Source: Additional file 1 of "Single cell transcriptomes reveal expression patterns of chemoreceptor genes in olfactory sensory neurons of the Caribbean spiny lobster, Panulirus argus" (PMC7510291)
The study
The authors collect single olfactory sensory neurons (OSNs), or small groups of them, from the antennule of a juvenile spiny lobster and sequence their RNA to see which receptor genes each expresses. Calcium imaging was used to test some cells with odorants before collection.

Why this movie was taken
It documents the imaging preparation. One excised annulus of the antennule's lateral flagellum was opened opposite the aesthetasc (olfactory) sensilla, exposing OSN cell bodies, which lie in clusters. Cells are loaded with the calcium dye Fluo-4 AM (brighter when calcium rises). Single-wavelength widefield fluorescence, one panel; the blue-green-yellow display is apparently false colour for intensity (no key given). The food odorant TetraMarine (500 mg/l) is given as one 800-ms pulse; in this preparation odorants flow over the sensilla, separately from the cell bodies. The recording lasts 52 s, played accelerated, in 49 frames (about 1 s apart if evenly spaced). Pulse time and scale are not given.

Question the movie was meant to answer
Does fluorescence in the OSN cell bodies change during the recording with the odorant pulse, and if so in which cells, when and for how long?

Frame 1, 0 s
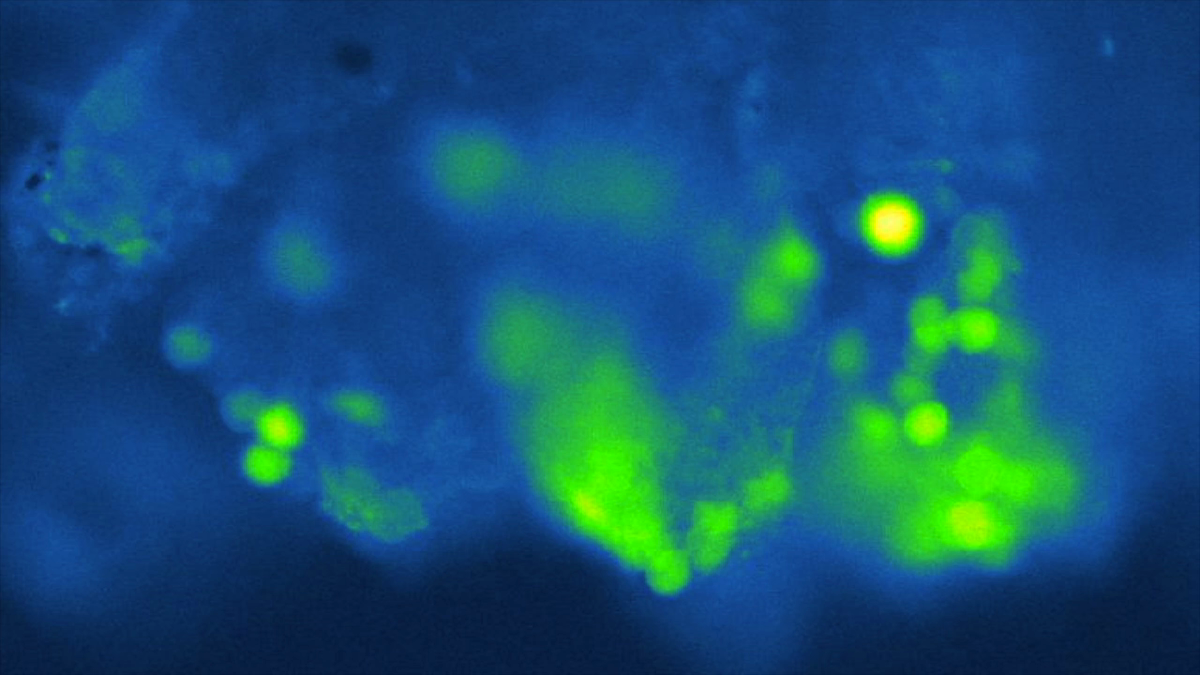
The olfactory sensory neurons (OSNs) appear to be at or near rest, but one frame cannot show whether the odorant has already arrived. Their somata form clusters inside the opened annulus: some are sharply rounded individual cells, while others, probably deeper, merge into a diffuse glow in which single-cell signals will be hard to separate.

In spiny lobsters generally, each OSN is bipolar. Its dendrite runs into an aesthetasc, where receptor proteins, largely ionotropic receptors built around co-receptors such as IR25a, meet odorants, and its axon runs toward the brain's olfactory lobe. Receptor channels that open depolarise the cell, and calcium can then enter the soma, probably in large part through voltage-gated channels. Because TetraMarine flows over the sensilla rather than the somata, a brightening soma would report a signal carried inward from the dendrite. The pulse therefore asks which OSNs carry receptors for this food mixture.

Fluo-4 is already uneven: one isolated round soma far outshines its neighbours, and a few others are moderately bright. That cell could have high calcium from spontaneous activity, as in the bursting OSNs known in lobsters, or from damage, or simply more dye; single-wavelength brightness cannot distinguish these. Changes within each cell, rather than starting brightness, will identify responders.

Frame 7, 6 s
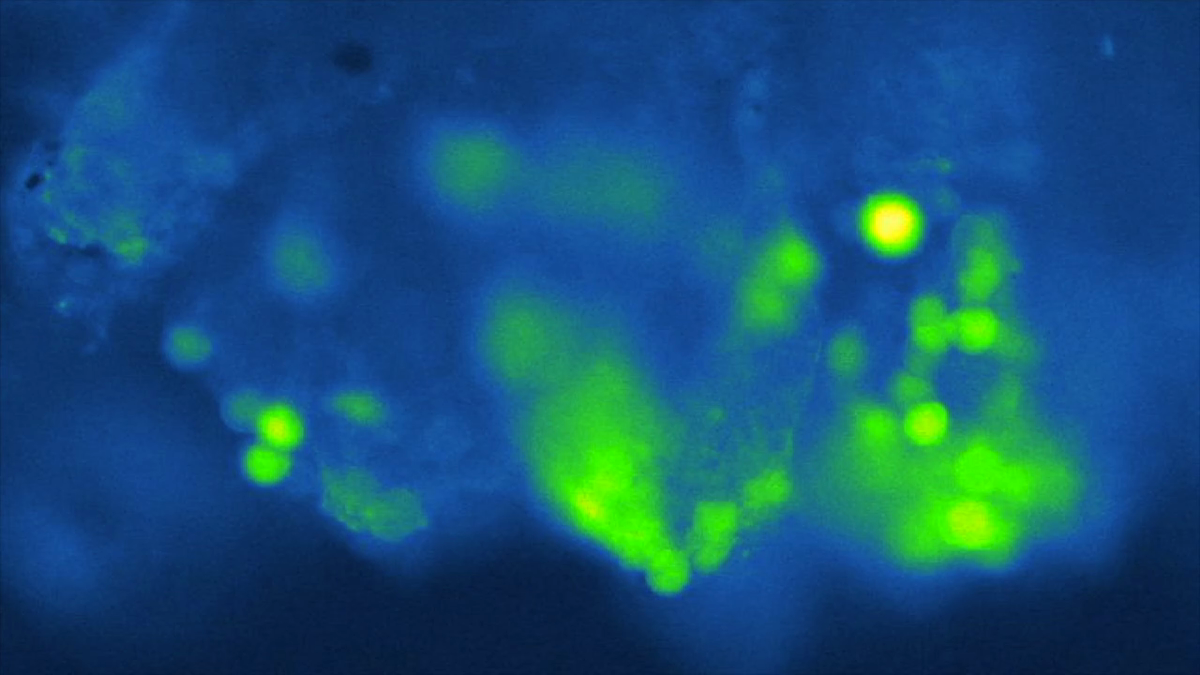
Most OSNs hold their calcium steady over these six seconds, but one cell at the tissue edge makes a brief calcium transient. This soma lies in the faint granular patch near the pair of bright rounded somata. Its Fluo-4 signal jumps within about a second at 2 s, then decays and is nearly gone by 6 s, while its neighbours do not change. A fast rise with a slower decay is what a short burst of spikes would leave behind as calcium enters and is then cleared. With no other cell joining, spontaneous activity is the likeliest reading, and TetraMarine has probably not yet reached the sensilla.

An even fainter rise may be starting near the tapered end of the central cluster, but it is only just beyond the flicker.

The outstandingly bright soma stays constant. Its centre lies at the top of the display scale and could hide a rise, but its dimmer rim is equally steady. This weakens, without excluding, the bursting explanation: in other recordings lobster OSN bursts can be many seconds apart (PMC3325939). Heavy dye loading or a lasting calcium elevation, perhaps from damage, fits better.

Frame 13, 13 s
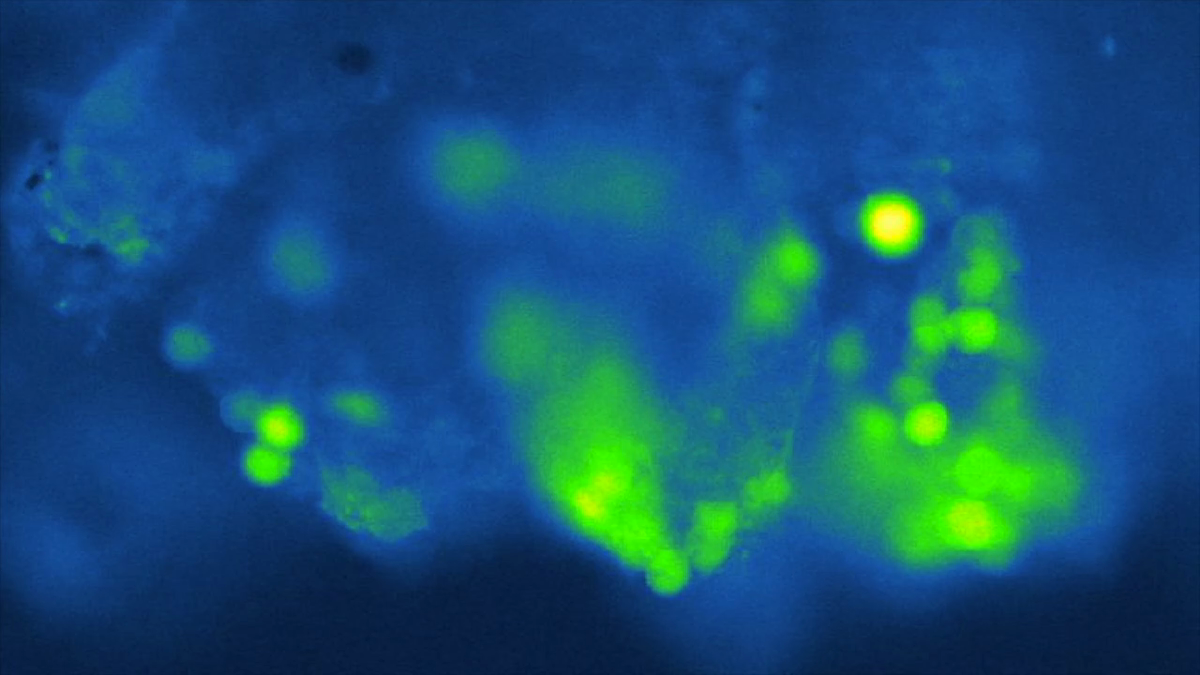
One or two OSNs deep in the central cluster are slowly raising their calcium, while nearly all others stay at rest. Near the cluster's tapered end, two small neighbouring spots strengthen step by step from about 6 s and have stopped climbing by 13 s, so that a second spot now stands beside the one already visible. The rise is local and takes some seven seconds, much slower than the transient at the tissue edge. Slow repeated firing, or calcium leaking into or released inside a cell, could produce it. Because no other cell moves with it, spontaneous activity is more likely than an odorant response.

The cell at the tissue edge has returned to rest and stays there, which completes its transient. A few blurred cells in the cluster below the brightest soma and in the column beside it brighten very slightly at about 10 s, too weakly to call. There is no coordinated rise that would mark the arrival of TetraMarine, so the baseline now probably extends to about 13 s.

The outstandingly bright soma has now stayed constant for 13 s, making frequent bursting less likely still.

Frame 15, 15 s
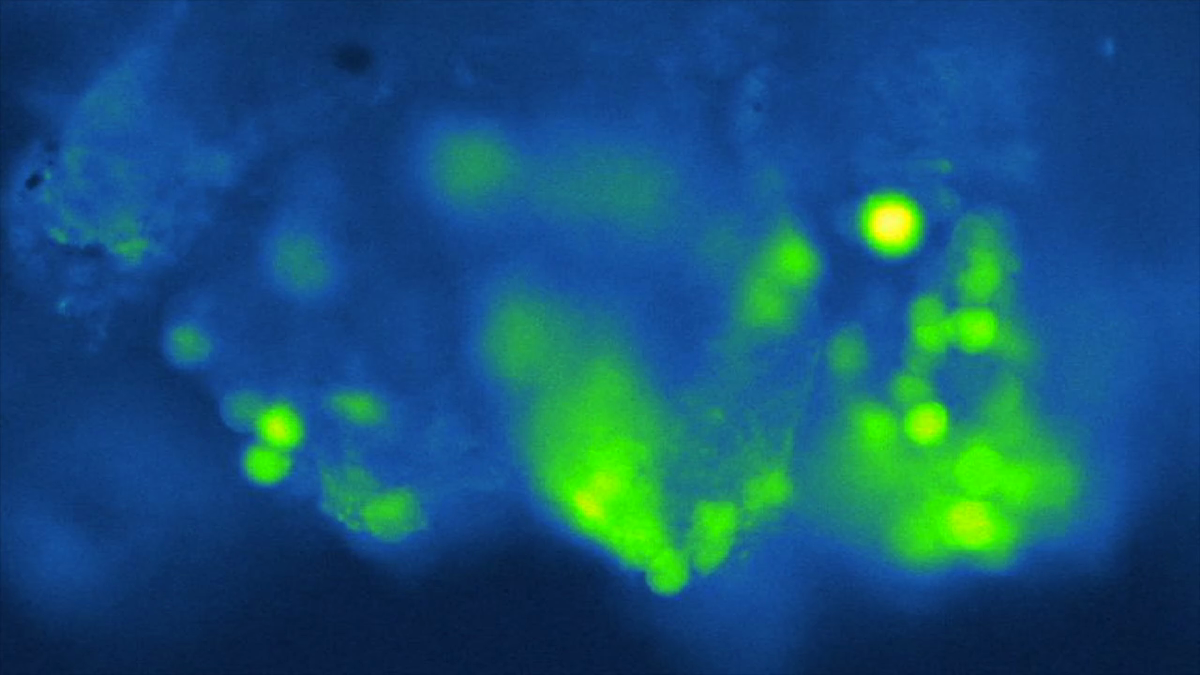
The OSNs are beginning a shared rise in calcium, led by one cell. The leader is the soma at the tissue edge that made the transient at 2 s. Its Fluo-4 signal jumps at 14 s and is stronger again at 15 s, about three times the size of that earlier event, so that it stands out clearly from the granular patch.

By 15 s roughly a quarter of the tissue has started to follow. The granular patch beside it, the small soma touching the round cell below the brightest soma, part of the cluster around that round cell and the upper part of the central cluster are all slightly brighter. The brightest soma and the dark surroundings do not change, which argues against a change in illumination.

Onsets within about a second of each other, in cells belonging to separate clusters, suggest a common trigger, and TetraMarine reaching the dendrites is the obvious candidate. The leader could be a sensitive or early-exposed cell, or could have fired another spontaneous burst by chance. The spots deep in the central cluster stay raised without growing; they rose well before the others and probably have a separate cause.

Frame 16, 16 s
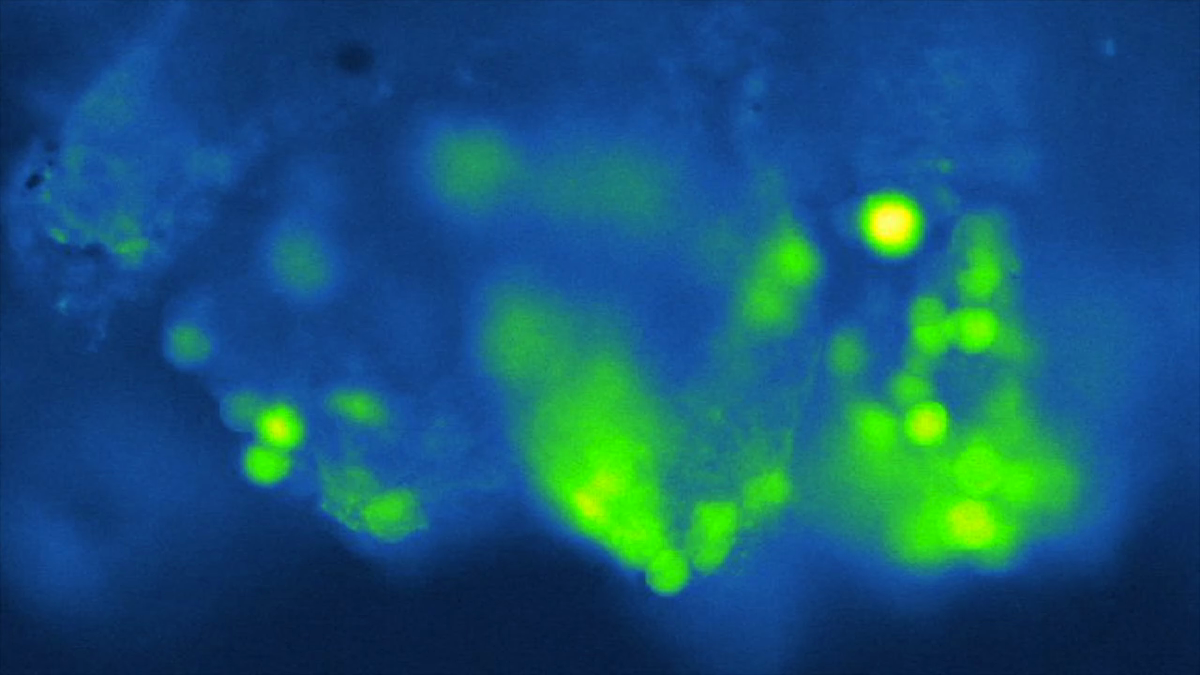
Most of the visible OSNs now raise their calcium together. Between 15 and 16 s the share of tissue above its baseline climbs from about a quarter to roughly three quarters. The small soma touching the round cell, the round cell itself, the column beside the brightest soma, the upper member of the bright pair, the upper central cluster and two faint, deep somata all gain Fluo-4 signal. Out-of-focus glow spreads this rise beyond the cells that make it, so the exact number of responders is uncertain, but it also appears in well-separated somata. The active cell at the tissue edge is still climbing.

Other work offers a reason to read this as an odorant response: lobster OSNs in one cluster show little or no correlated spontaneous activity (PMC3325939), whereas most respond to TetraMarine (PMC3615998). A one- or two-second rise shared by several clusters therefore fits odorant reaching the dendrites much better than coincident bursts. A common disturbance, such as a pressure change when the flow switches, is not excluded.

The lower member of the bright pair stays flat beside its rising neighbour, which rules out a brightening of the whole field.

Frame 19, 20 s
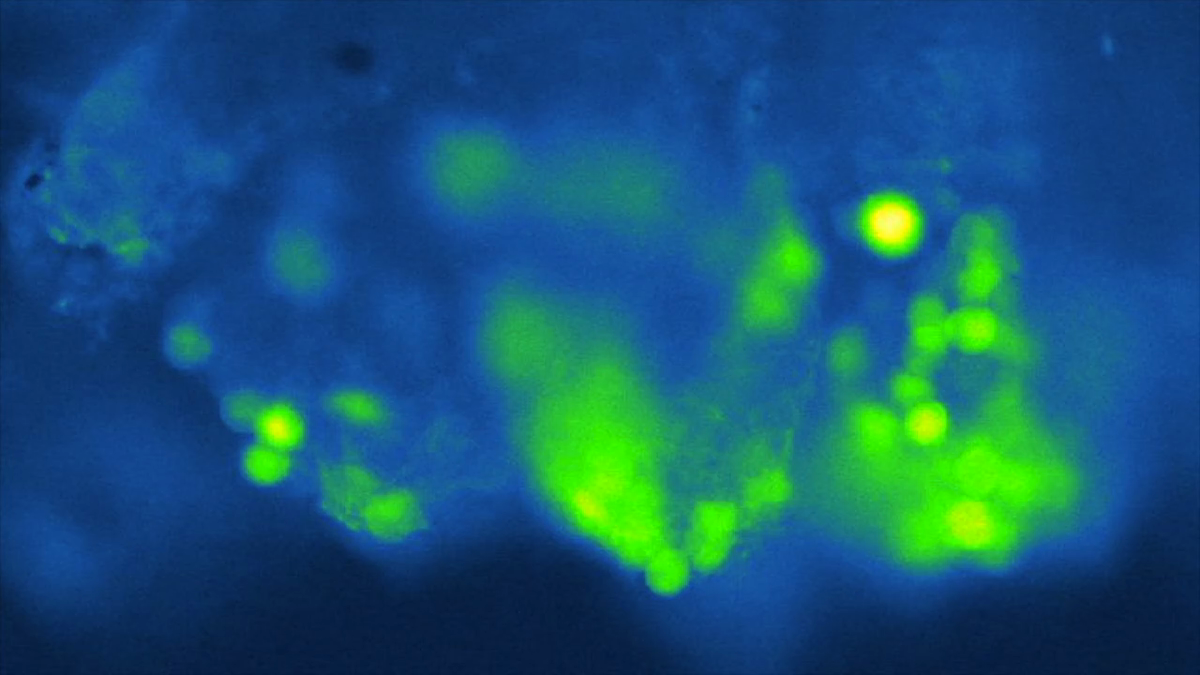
The shared calcium rise slows and approaches its plateau in most OSNs. By 20 s nearly nine-tenths of the visible tissue is above baseline, and most places had passed half of their rise between 16 and 18 s. The small soma touching the round cell below the brightest soma shows one of the largest rises, climbing since 15 s. The round cell brightens too, though less obviously because it started brighter. The blurred upper end of the cluster beside the brightest soma and the two faint, deep somata now show clearly.

The first active cell, at the tissue edge, has reached its maximum, whereas the upper member of the bright pair is still climbing. These differences could come from receptor set, sensitivity, calcium handling or the time at which odorant reached each sensillum.

Deep in the central cluster, the two spots fade while the tissue around them brightens. Their transient began several seconds before the shared rise and ends during it, which makes an independent, probably spontaneous, event more likely. A response to TetraMarine that suppressed this cell is possible, since a small minority of lobster OSNs are inhibited by odorants (PMC3325939).

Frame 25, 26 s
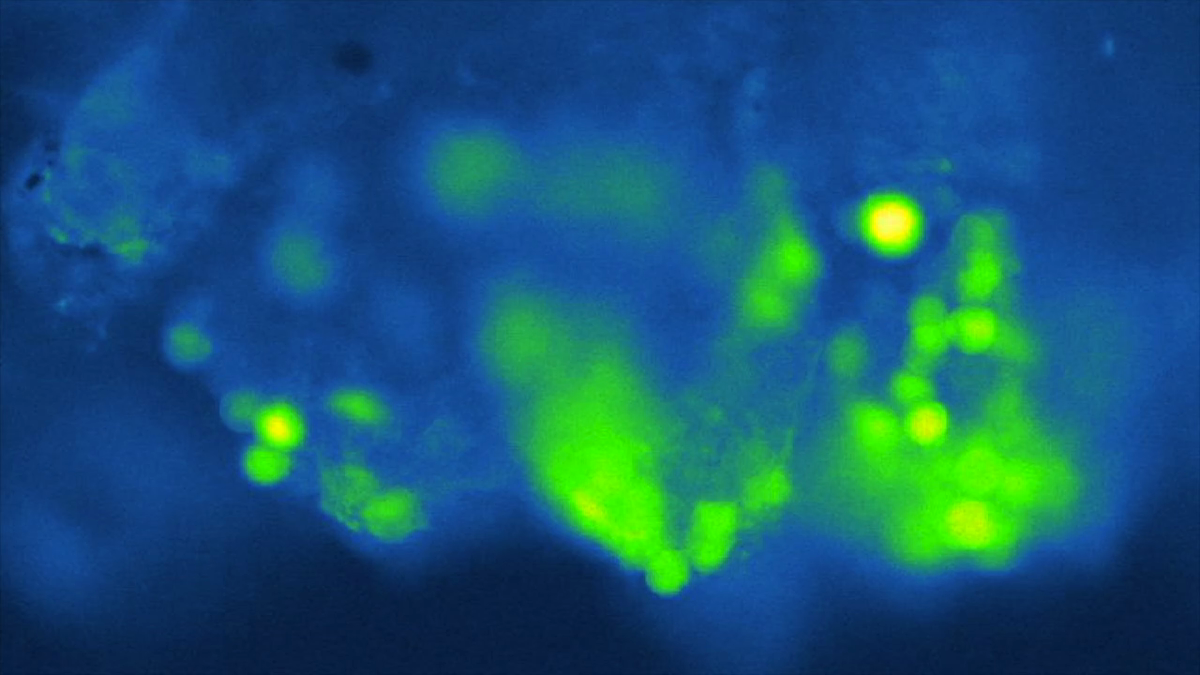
The OSN population reaches its calcium maximum in this interval and holds most of it. Most responding places peak between about 21 and 25 s and still keep around nine-tenths of their rise at 26 s. The small soma touching the round cell below the brightest soma levels off near its maximum. The round cell and the upper member of the bright pair are still gaining signal, the latter now distinctly brighter than its unchanging lower neighbour. The first active cell, at the tissue edge, has begun a slight decline about 12 s after its rise.

Plateaus this long outlast an 800-ms pulse, so they would need prolonged firing, slow calcium extrusion, dye buffering or odorant lingering around the sensilla. Since many cells share the plateau, a feature common to all, such as the dye or the odorant's washout, could contribute, while the late climbers point to differences between cells as well.

The two spots deep in the central cluster have lost most of their earlier rise, so their slow transient is nearly over while the cells around them stay active.

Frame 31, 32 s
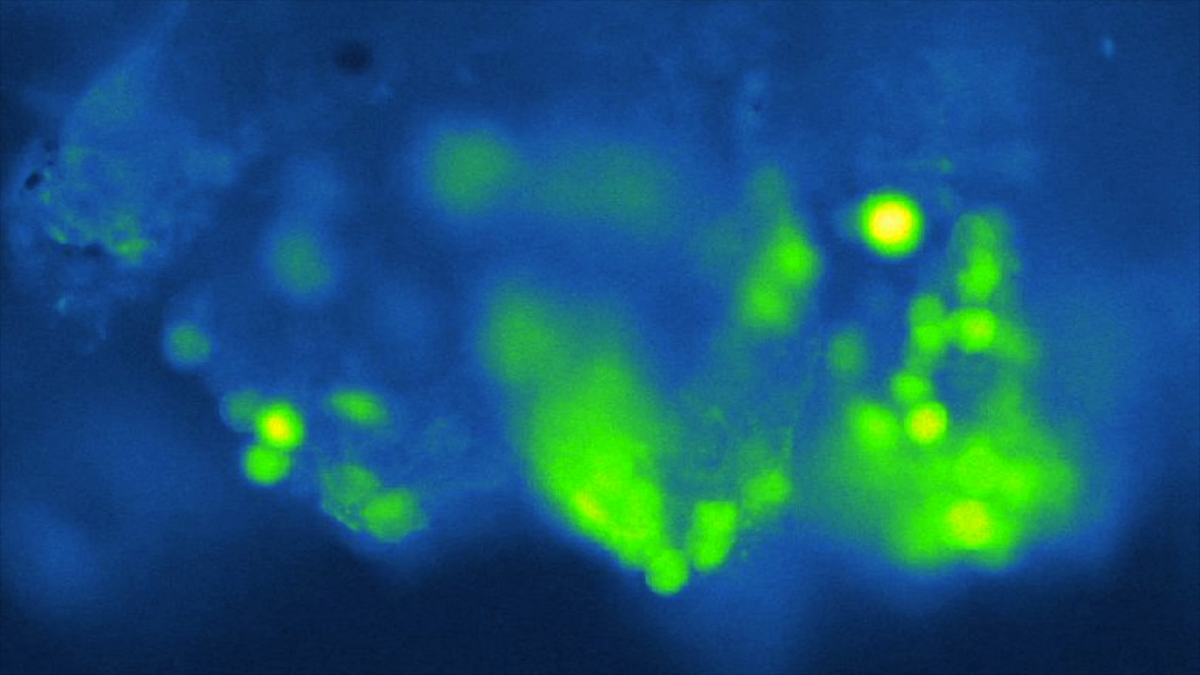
The OSNs as a population now begin to lower their calcium, slowly and unequally. By 32 s a typical responding place keeps about four-fifths of its rise. The blurred cells on the far flank of the cluster below the brightest soma and the upper central cluster fade first. The first active cell, at the tissue edge, is down by about a tenth of its rise since 26 s, roughly 18 s after it began. The small soma touching the round cell and the somata beside the tapered end of the central cluster show no decline.

Cells that rose within a few seconds of each other are therefore parting in their recovery. Calcium removal may be faster in some, or firing may last longer in others. Bleaching or a focus shift would not spare particular somata in this way, although a slow loss of dye signal could add to the general decline.

The two spots deep in the central cluster have returned to about their starting level, which ends their transient. The brightest soma and the lower member of the bright pair remain flat.

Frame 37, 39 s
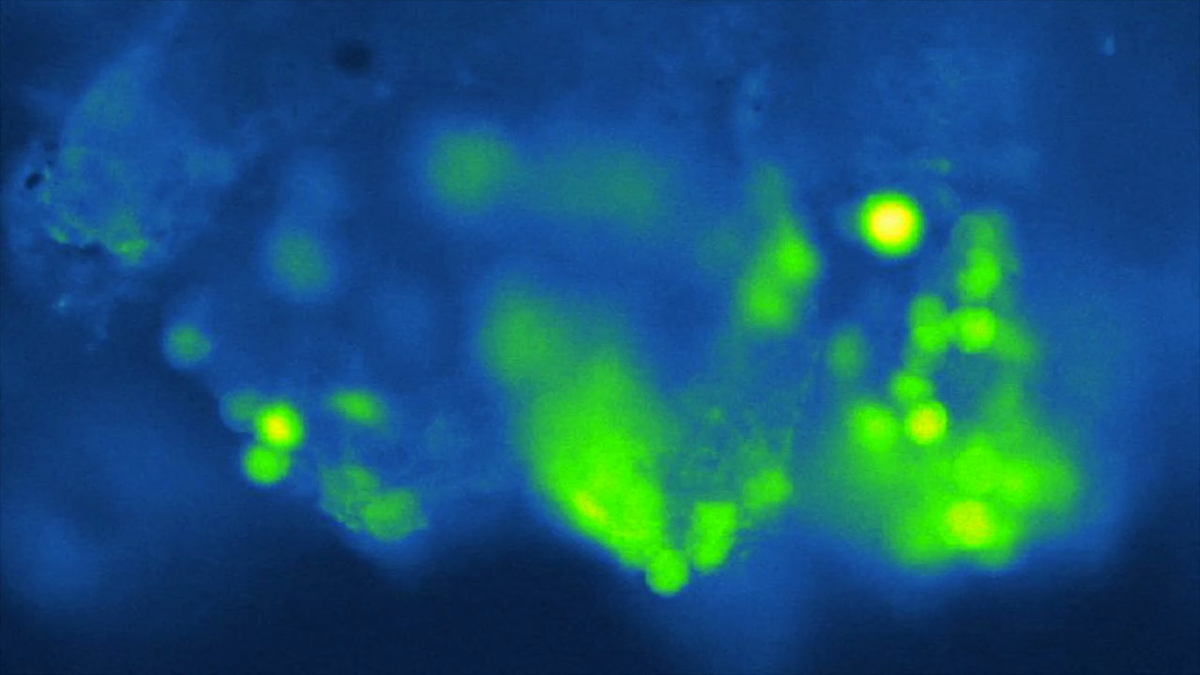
The calcium decline continues across the OSNs, most clearly in the first active cell, at the tissue edge. That soma keeps only a little over half of its rise at 39 s, having lost much more since 32 s than in the six seconds before. Calcium removal, probably by pumps and exchangers in the plasma membrane and uptake into internal stores, must now clearly exceed entry about 25 s after its rise began. Perhaps its firing has just stopped.

A typical responding place retains about seven-tenths of its rise. The far flank of the cluster below the brightest soma and the upper central cluster keep fading, and the upper member of the bright pair has started to. The small soma touching the round cell and the somata beside the tapered end of the central cluster still hold nearly all of theirs. One blurred soma in the cluster beside the brightest cell has even crept up since 32 s.

Recovery in many cells weakens the idea that the shared rise was lasting damage, and fits a slow transient after a common stimulus. The unequal timing suggests that clearance or continued entry differs from cell to cell.

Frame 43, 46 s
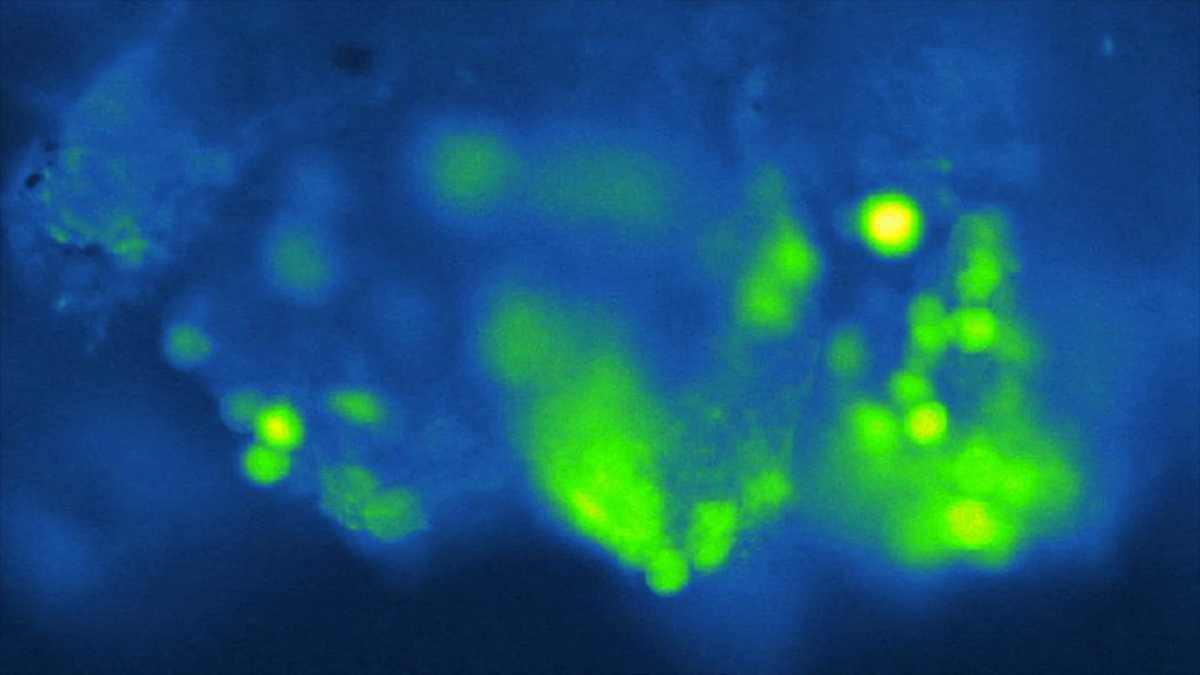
The OSNs go on clearing calcium, and the first active cell interrupts its recovery with a small new rise. At about 42 s this soma, at the tissue edge, brightens for one or two seconds and then resumes its decline, while its neighbours do not brighten. This resembles its lone event at 2 s, so the cell probably fires short spontaneous bursts of its own as well as joining the shared rise. Whether it is a true bursting OSN cannot be told from two events of unequal size.

Elsewhere the decline is broad: a typical responding place keeps a little over half of its rise at 46 s. The upper member of the bright pair and the far flank of the cluster below the brightest soma are fading. The small soma touching the round cell still holds nearly all of its signal, some 31 s after it began to climb. An 800-ms odorant pulse would not by itself keep calcium up that long, so continued firing or entry, or poor extrusion, is more likely, with stress from dissection remaining possible.

No further wave of activity appears, as would be expected after a single pulse.

